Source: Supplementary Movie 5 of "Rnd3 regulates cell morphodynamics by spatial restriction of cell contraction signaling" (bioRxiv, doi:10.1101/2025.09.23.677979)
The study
The authors image A431 cells, a highly motile human cell line, and use optogenetic, chemical and knockdown perturbations to ask how Rnd3, an unconventional Rho-family GTPase, relates to the GTPases Rac1 and RhoA and to changes in cell shape. Rnd3 is always GTP-bound, so its presence at the plasma membrane, rather than its nucleotide state, is used as the readout of its activity.

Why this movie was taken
It shows Rnd3 in an unperturbed cell migrating spontaneously on fibronectin-coated glass. Green is mCitrine-Rnd3, expressed at low level from a weak promoter. Magenta is mCherry, a volume marker used to follow the cell outline independently of Rnd3. Where both are strong, the overlay looks white. Imaging is TIRF, so only signal close to the glass, at the cell's attached underside, is seen. Single merged panel; one frame every 20 s for about 60 min at 37 °C; clock in min:s; scale bar 10 µm. A companion movie shows mCitrine alone as control.

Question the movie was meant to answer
How is Rnd3 distributed across the cell attachment area over time, and does its local level relative to the volume marker vary with movement of the cell edge?

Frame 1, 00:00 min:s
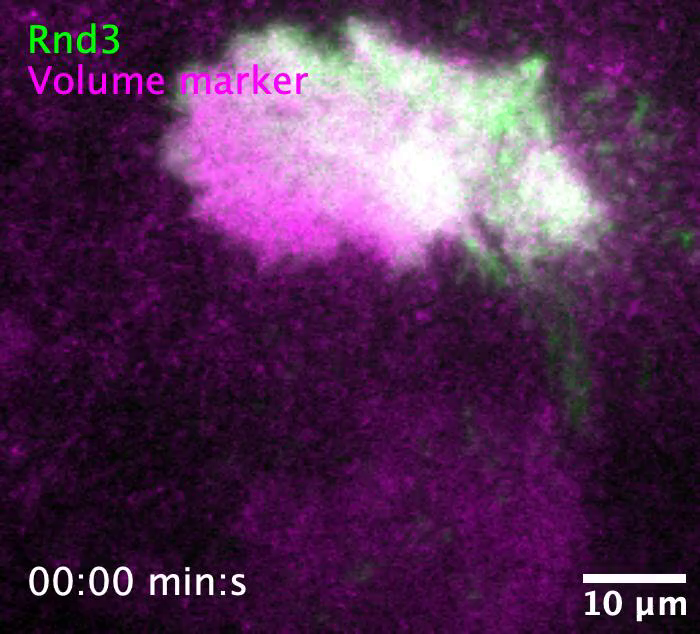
An A431 cell crawls by pushing out its edge in some places and pulling it in at others. Rac1 drives actin assembly in protrusions, and RhoA drives actomyosin contraction, while integrins grip the fibronectin. Rnd3 cannot hydrolyse GTP, so it is controlled by its amount and its attachment to the membrane through a lipid anchor. In other cells, Rnd3 antagonises RhoA signalling, partly through p190RhoGAP, and phosphorylation with 14-3-3 binding can pull it off the membrane. The movie asks whether Rnd3 at the attached underside, judged against cytosolic mCherry, follows edge movement.

The cell is already polarised in its Rnd3. One broad, lobed margin carries strong volume marker but little Rnd3, whereas Rnd3 is relatively enriched along the opposite margin and toward the end with a pointed corner. Beyond that end, thin Rnd3-bearing strands lie on the glass with little cytoplasm, probably retraction fibres left where the cell has withdrawn. Their high ratio may partly reflect thin membrane enclosing almost no volume. The two brightest patches contain both markers, so they may simply be thicker or more closely attached regions.

The Rnd3-poor margin may be the advancing front, but one frame cannot show direction.

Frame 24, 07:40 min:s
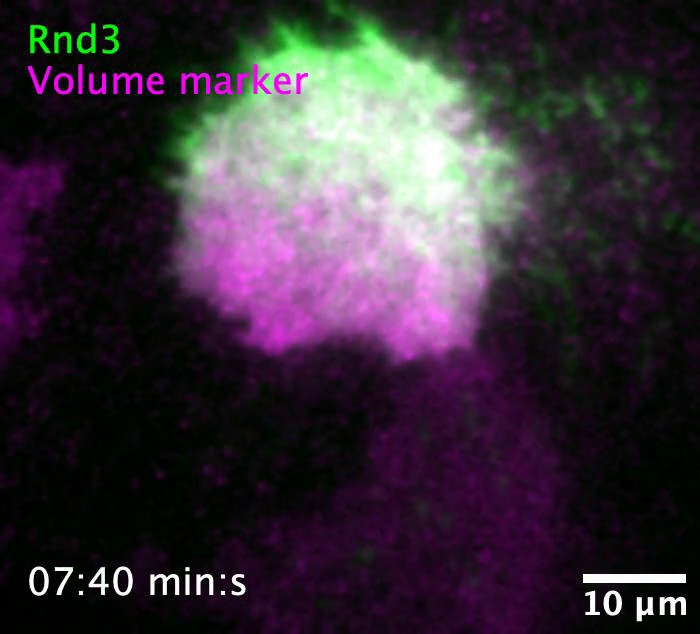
The cell has committed to a direction: the Rnd3-poor margin is the front, as suspected. It advanced about 8–9 µm, roughly 1 µm/min, and stayed low in Rnd3 relative to mCherry as it grew. By about 04:00 one corner of this front had met a dim mCherry-containing patch with its own moving edge, probably a neighbouring cell. The lobe at the pointed end was drawn into the body over the same period, and its corner collapsed early, so the elongated footprint became compact. Probably Rac1-driven actin assembly extends the front while actomyosin shortens the rear, though neither is imaged here.

Rnd3 became steadily more prominent along the margin opposite the front, which has hardly withdrawn yet and now ends in Rnd3-rich spikes with little volume marker. The Rnd3 signal itself rose there while mCherry fell, so Rnd3 is probably accumulating on that membrane, though draining or bleaching mCherry exaggerates the ratio. Rnd3-bearing remnants persist on the glass beyond the retracted lobe, supporting the retraction-fibre reading. Rnd3 is thus linked to the rear, but cause and consequence remain open.

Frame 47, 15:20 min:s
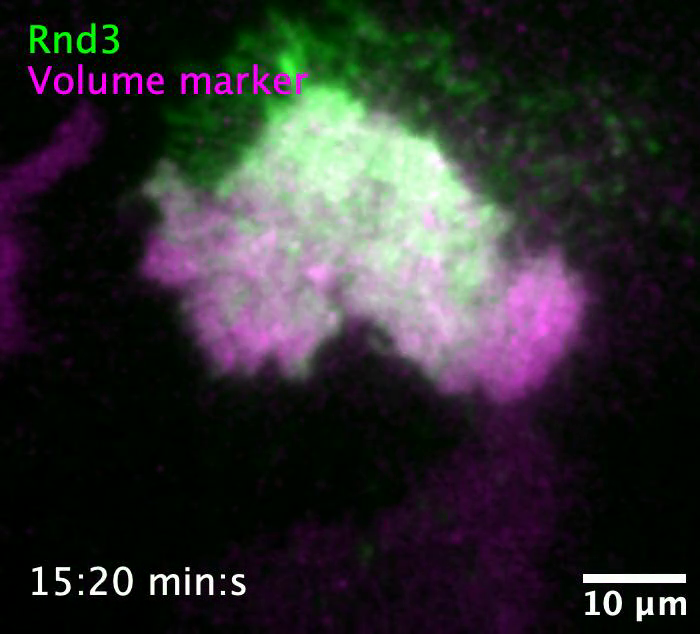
The cell's front has split, and the rear has let go at last. The broad advance slowed to about 2–3 µm and the middle of the front drew back by about 2 µm, deepening the notch into a cleft between two lobes. From about 10:20 a fresh protrusion pushed sideways from the lobe that touches the dim neighbour, at roughly 1 µm/min. It stayed strongly Rnd3-poor, with a sharp boundary against the Rnd3-rich body, while the older, stalling front gained Rnd3 relative to mCherry, including beside the cleft. Low Rnd3 thus marks active extension rather than a fixed end of the cell. Probably Rac1 activity has shifted to the new lobe, perhaps deflected by the contact, and Rnd3 reaches older membrane as protrusion fades.

The rear margin withdrew about 5–7 µm, leaving a field of Rnd3-bearing strands almost devoid of volume marker, probably retraction fibres. Rnd3 remained high across the adjoining attached membrane, where mCherry is also strong, so draining cytoplasm alone does not readily explain the enrichment. Whether Rnd3 helps drive withdrawal remains open.

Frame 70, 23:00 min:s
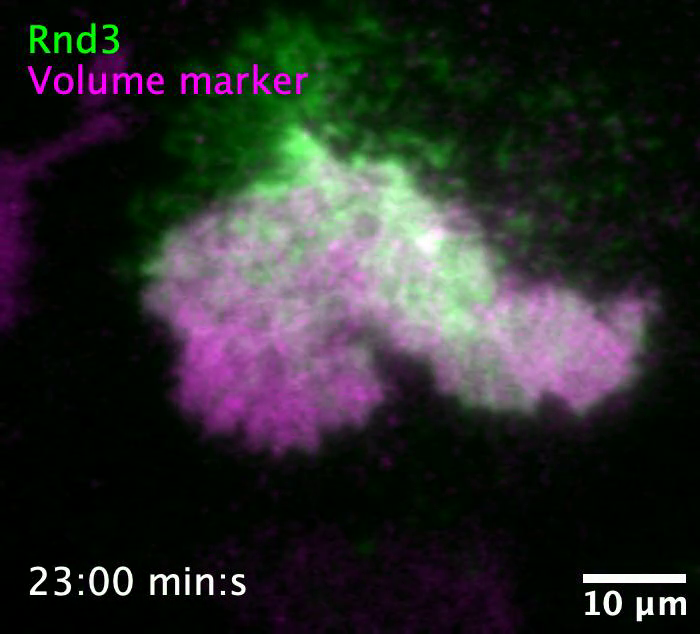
The cell's leading activity has passed from one lobe to the other. The sideways lobe kept extending for about 5 µm until roughly 19:20, then stalled; by 19:40 the neighbour had drawn away from it. Rnd3 rose relative to mCherry first at its base while the tip was still advancing, then through most of the lobe: its tip went from about half the cell's median ratio at 19:00 to near the median by 23:00. The older lobe, which had stalled and gained Rnd3, restarted with a narrow projection by 19:20, broadened and advanced about 7 µm, becoming Rnd3-poor again. A third, small projection on the cell's other flank repeated the cycle: Rnd3-poor while extending to about 18:00, Rnd3-richer by 19:00, then withdrawn. The low-Rnd3 state is therefore reversible and follows renewed extension, probably as the lobes compete for Rac1-driven actin assembly. A lipid-anchored protein would be expected to diffuse into a lobe within a minute or so, so a deficit lasting minutes hints at local exclusion or removal.

The rear held until about 19:20, narrowed into an Rnd3-rich tail by 21:40, then collapsed by 3–4 µm within about 80 s, leaving more Rnd3-bearing strands.

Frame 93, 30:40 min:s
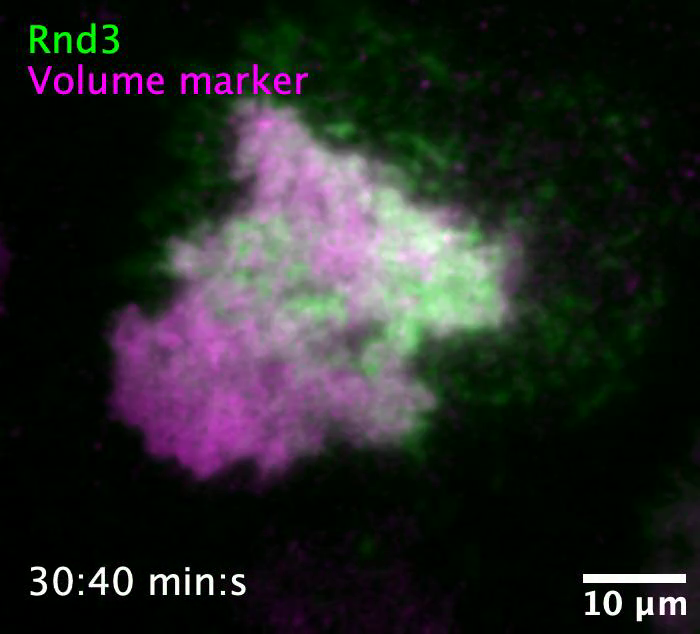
The cell resolves the competition between its lobes: the sideways lobe loses and is withdrawn. Its edge pulled back about 11 µm, at roughly 2 µm/min after 26:40. A thin, mCherry-containing strand at its tip held on and lost its visible connection near the glass by about 27:00, suggesting that adhesion outlasted contraction. Rnd3 was highest in the body just behind this lobe; the tip, which had regained Rnd3 before it moved back, stayed near the cell's median ratio until it was engulfed. Rnd3 therefore need not flood an edge before it retracts. Contraction at the Rnd3-rich base probably reels the lobe in.

The remaining front turned away from the failing lobe, advanced about 6 µm and stayed strongly Rnd3-poor, while the front's other half gained Rnd3 and became separated by a notch.

From about 28:00, the old rear tip broadened and pushed out about 3 µm, filling with mCherry and losing its relative Rnd3 enrichment. Even former rear membrane can thus switch to a protrusive state. Incoming volume explains only part of that change, because the Rnd3 signal itself dropped by more than a third.

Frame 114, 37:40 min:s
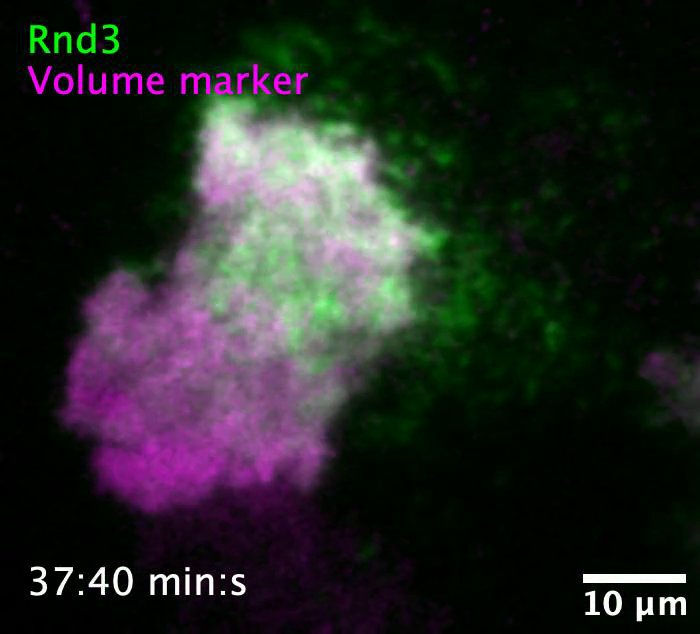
The protrusion that formed from the old rear tip goes through a full cycle and fails, leaving one dominant front. It broadened and advanced about 3 µm until roughly 34:20, most Rnd3-poor at 33:00. Rnd3 then rose from the body side while the tip was still creeping outward, passed the cell's median ratio by 35:00 as withdrawal began, and filled the lobe as it drew back 2–3 µm by 36:40. Since mCherry stayed strong there, draining cytoplasm does not explain this rise. Rnd3 recovery thus begins before withdrawal, as it did in the sideways lobe, but here by only a minute or two and to a higher level.

The Rnd3-rich margin opposite the main front held until about 33:00, tapered to a point, then retracted roughly 8 µm at nearly 2 µm/min, leaving Rnd3-bearing strands. Probably its adhesions yielded to actomyosin tension. The main front advanced about 5 µm and stayed Rnd3-poor, restoring a simple front–rear axis. By about 36:40 the dim neighbour had advanced again and met this front.

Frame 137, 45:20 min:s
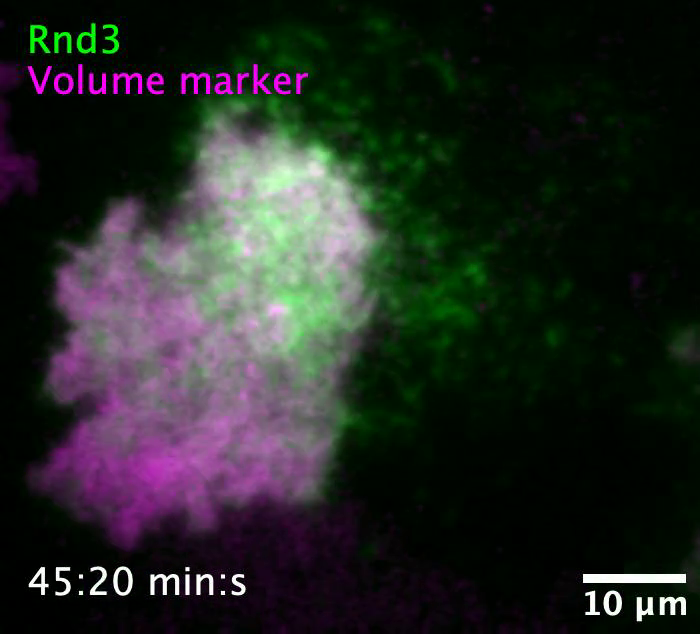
The cell keeps its front–rear axis, but its front breaks into smaller, separately timed protrusions. The edge farthest from the body advanced until about 39:00–41:20, depending on the sector, then a notch opened as its middle eased back. Below the notch, a new corner pushed out about 3–4 µm between 41:20 and 44:00 and stayed the most Rnd3-poor part of the cell. The sector facing the faint neighbour stalled and gained Rnd3 relative to mCherry, most clearly at its corner. Contact may have suppressed Rac1 there, but that is a guess.

The side lobe complicates the rule: it grew, paused and turned Rnd3-richer by 41:20, then extended again by about 3 µm after 44:00 with only intermediate Rnd3. Low Rnd3 therefore favours protrusion, but extension does not seem to require full clearance.

The Rnd3-rich rear crept in by about 5 µm, without the earlier abrupt collapses, and left more Rnd3-bearing membrane on the glass. Its adhesions probably yielded gradually under steady tension.

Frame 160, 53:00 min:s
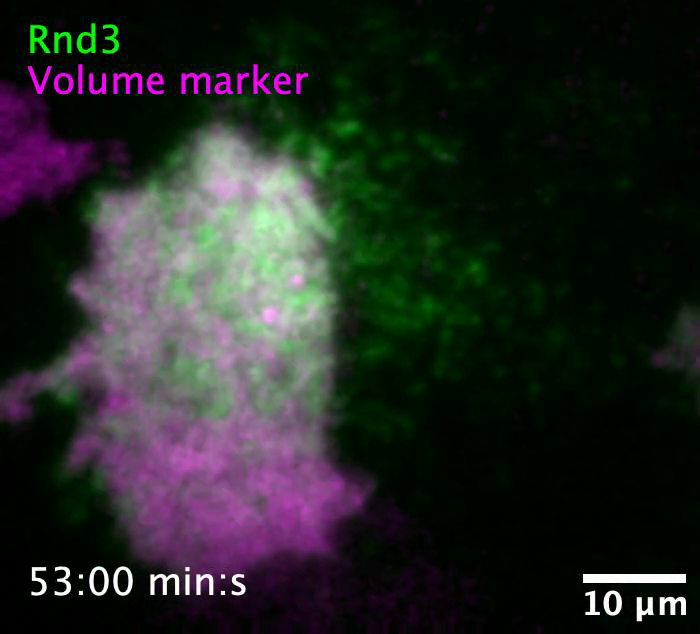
The cell steers toward the faint neighbour by giving up one front corner and reviving another sector. The corner that was most Rnd3-poor first pushed part of its edge about 3–4 µm farther until 47:40, then gained Rnd3 as its outer side withdrew roughly 5–6 µm. The stalled sector restarted by 48:00, first at its far corner. Its notch filled by 51:40, giving a broad front that had gained about 5 µm and was Rnd3-poor again. This weakens my guess that contact suppressed Rac1 there. The Rnd3-rich area keeps its size but shifts forward with the body, with a sharp boundary at the front.

The side lobe extended about 3 µm while Rnd3-poor, stalled by 47:00–47:20, gained Rnd3 from 47:40, and met another advancing cell at about 48:20–48:40. It withdrew about 2 µm from 50:00 and its cleft closed; the other cell backed off by 53:00. Contact may have hastened withdrawal. Rnd3 began rising less than a minute before edges visibly touched, so an earlier unseen contact is not excluded.

A narrow spike at the rear lengthened until 47:20 and collapsed by 49:00. From 50:20, a narrow Rnd3-poor projection grew outward between withdrawing edges, so protrusion can still arise very locally. The rear crept in about 4 µm, leaving Rnd3-bearing remnants.

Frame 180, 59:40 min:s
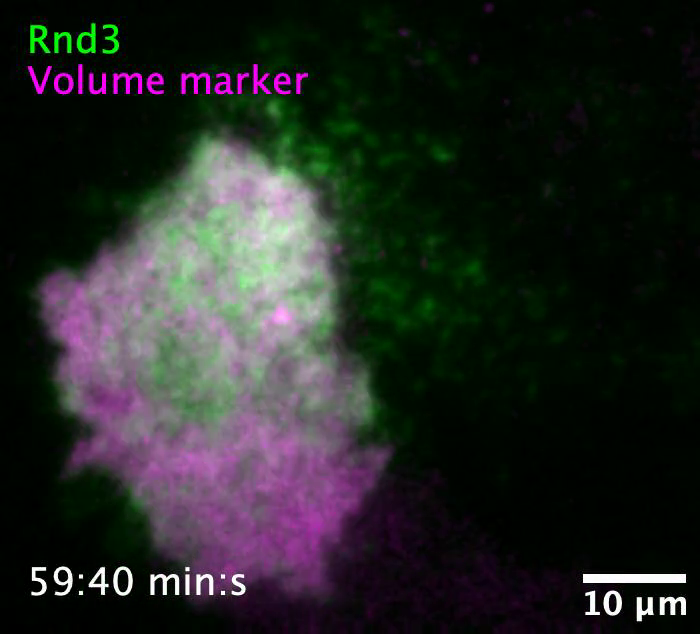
The cell swaps one lateral protrusion for a broader one and keeps its main front. The narrow projection that arose between withdrawing edges shortened and was absorbed by about 56:20. The margin beside it filled out into a lobe that gained about 3–4 µm and stayed Rnd3-poor at its rim. The flank toward the rear, already Rnd3-bearing, drew in about 4–5 µm, while the other cell moved out of view.

The main front's tip advanced about 3 µm, Rnd3-poor throughout, but narrowed as its side edge eased inward. The opposite flank bulged about 4 µm while carrying appreciable Rnd3, so extension can again occur without full clearance; passive displacement of cell contents is possible there. The rear tip moved only about 1 µm, and Rnd3-bearing remnants persist on the glass.

Across the hour, edges advancing faster than 0.75 µm/min carried about half the cell's median Rnd3-to-mCherry ratio, and retracting edges about 1.3 times it. The ratio tended to trail edge movement by up to about a minute. That fits antagonism between Rac1 and Rnd3, but neither Rac1 nor RhoA is imaged, and correlation alone cannot show what causes what.

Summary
A migrating A431 cell extends its edge where, probably, Rac1-driven actin assembly wins, and withdraws where actomyosin contraction overcomes adhesion. Rnd3, always GTP-bound, follows this balance through its presence at the attached membrane. By 07:40 a Rnd3-poor front was advancing at about 1 µm/min, opposite a Rnd3-rich margin, with one corner touching a dim neighbouring cell. The front split by 15:20, and its lobes then competed. The sideways lobe extended until about 19:20, stalled as the neighbour drew away, regained Rnd3 by 23:00 and was pulled back by 30:40, while the other lobe restarted and became Rnd3-poor again. The old rear tip protruded from 28:00 to 34:20, then gained Rnd3 and withdrew by 36:40, leaving one dominant front. From 37:40 that front advanced in separately timed sectors against the neighbour, and one lateral lobe met another cell near 48:30 and later withdrew. The rear retracted in bursts until about 37:00, then crept, leaving Rnd3-bearing membrane on the glass. By 59:40 the main front had moved roughly 30 µm from its starting position.

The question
Rnd3 occupies the attachment area unevenly and is redistributed within minutes. The movie answers yes for this cell: edges advancing faster than 0.75 µm/min carry about half the median Rnd3-to-mCherry ratio, retracting edges about 1.3 times it, and the ratio tends to trail edge movement by up to a minute. In the mCitrine control movie the ratio barely changes with edge movement, so thickness or volume alone is unlikely to explain this. Frames at 15:20 and 30:40 show it best, with 59:40 confirming it. Reversals at 19:00–23:00 and 33:00–36:40 show the ratio following local edge state. Exceptions exist: a retracting lobe tip reached only the median near 28:00, and some extensions carried Rnd3. Thin membrane can still raise the ratio at the rear. Cause is not settled; because Rnd3 opposes RhoA in other cells, its abundance in withdrawing membrane need not mean it drives withdrawal.

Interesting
First, advancing lobes stay Rnd3-poor for minutes behind a fairly sharp boundary (15:20, 30:40), although lipid-anchored proteins should diffuse in sooner. Front membrane may remove Rnd3, or a barrier may exist. Phosphorylation with 14-3-3 binding extracts Rnd3 elsewhere, but its key site depends on ROCK (PMC3690454), a RhoA effector, so that route would need ROCK or another kinase active at the front. The pattern is convincing; the mechanism is a guess. FRAP across the boundary, non-phosphorylatable Rnd3 and an anchor-only probe would test it.

Second, the cell leaves Rnd3-bearing membrane where its rear and sideways lobe withdrew, and some persists, dimmer and still patchy, to 59:40. These are probably retraction fibres, which in other cells break and release vesicles (PMC5674152), and could drain Rnd3 or mark the path. The deposits are certain, their identity is not. Membrane dyes, integrin or tetraspanin-4 labels and electron microscopy would help.

Third, both withdrawing lobes regained Rnd3 before their edges moved back, but differently: minutes ahead and only to the median in the sideways lobe, with enrichment at its base (26:40–30:40), and a minute or two ahead and above the median in the other (33:20–36:40). Contraction may pull from different sites. Confidence is low with two events; RhoA and myosin reporters alongside Rnd3 would test this.

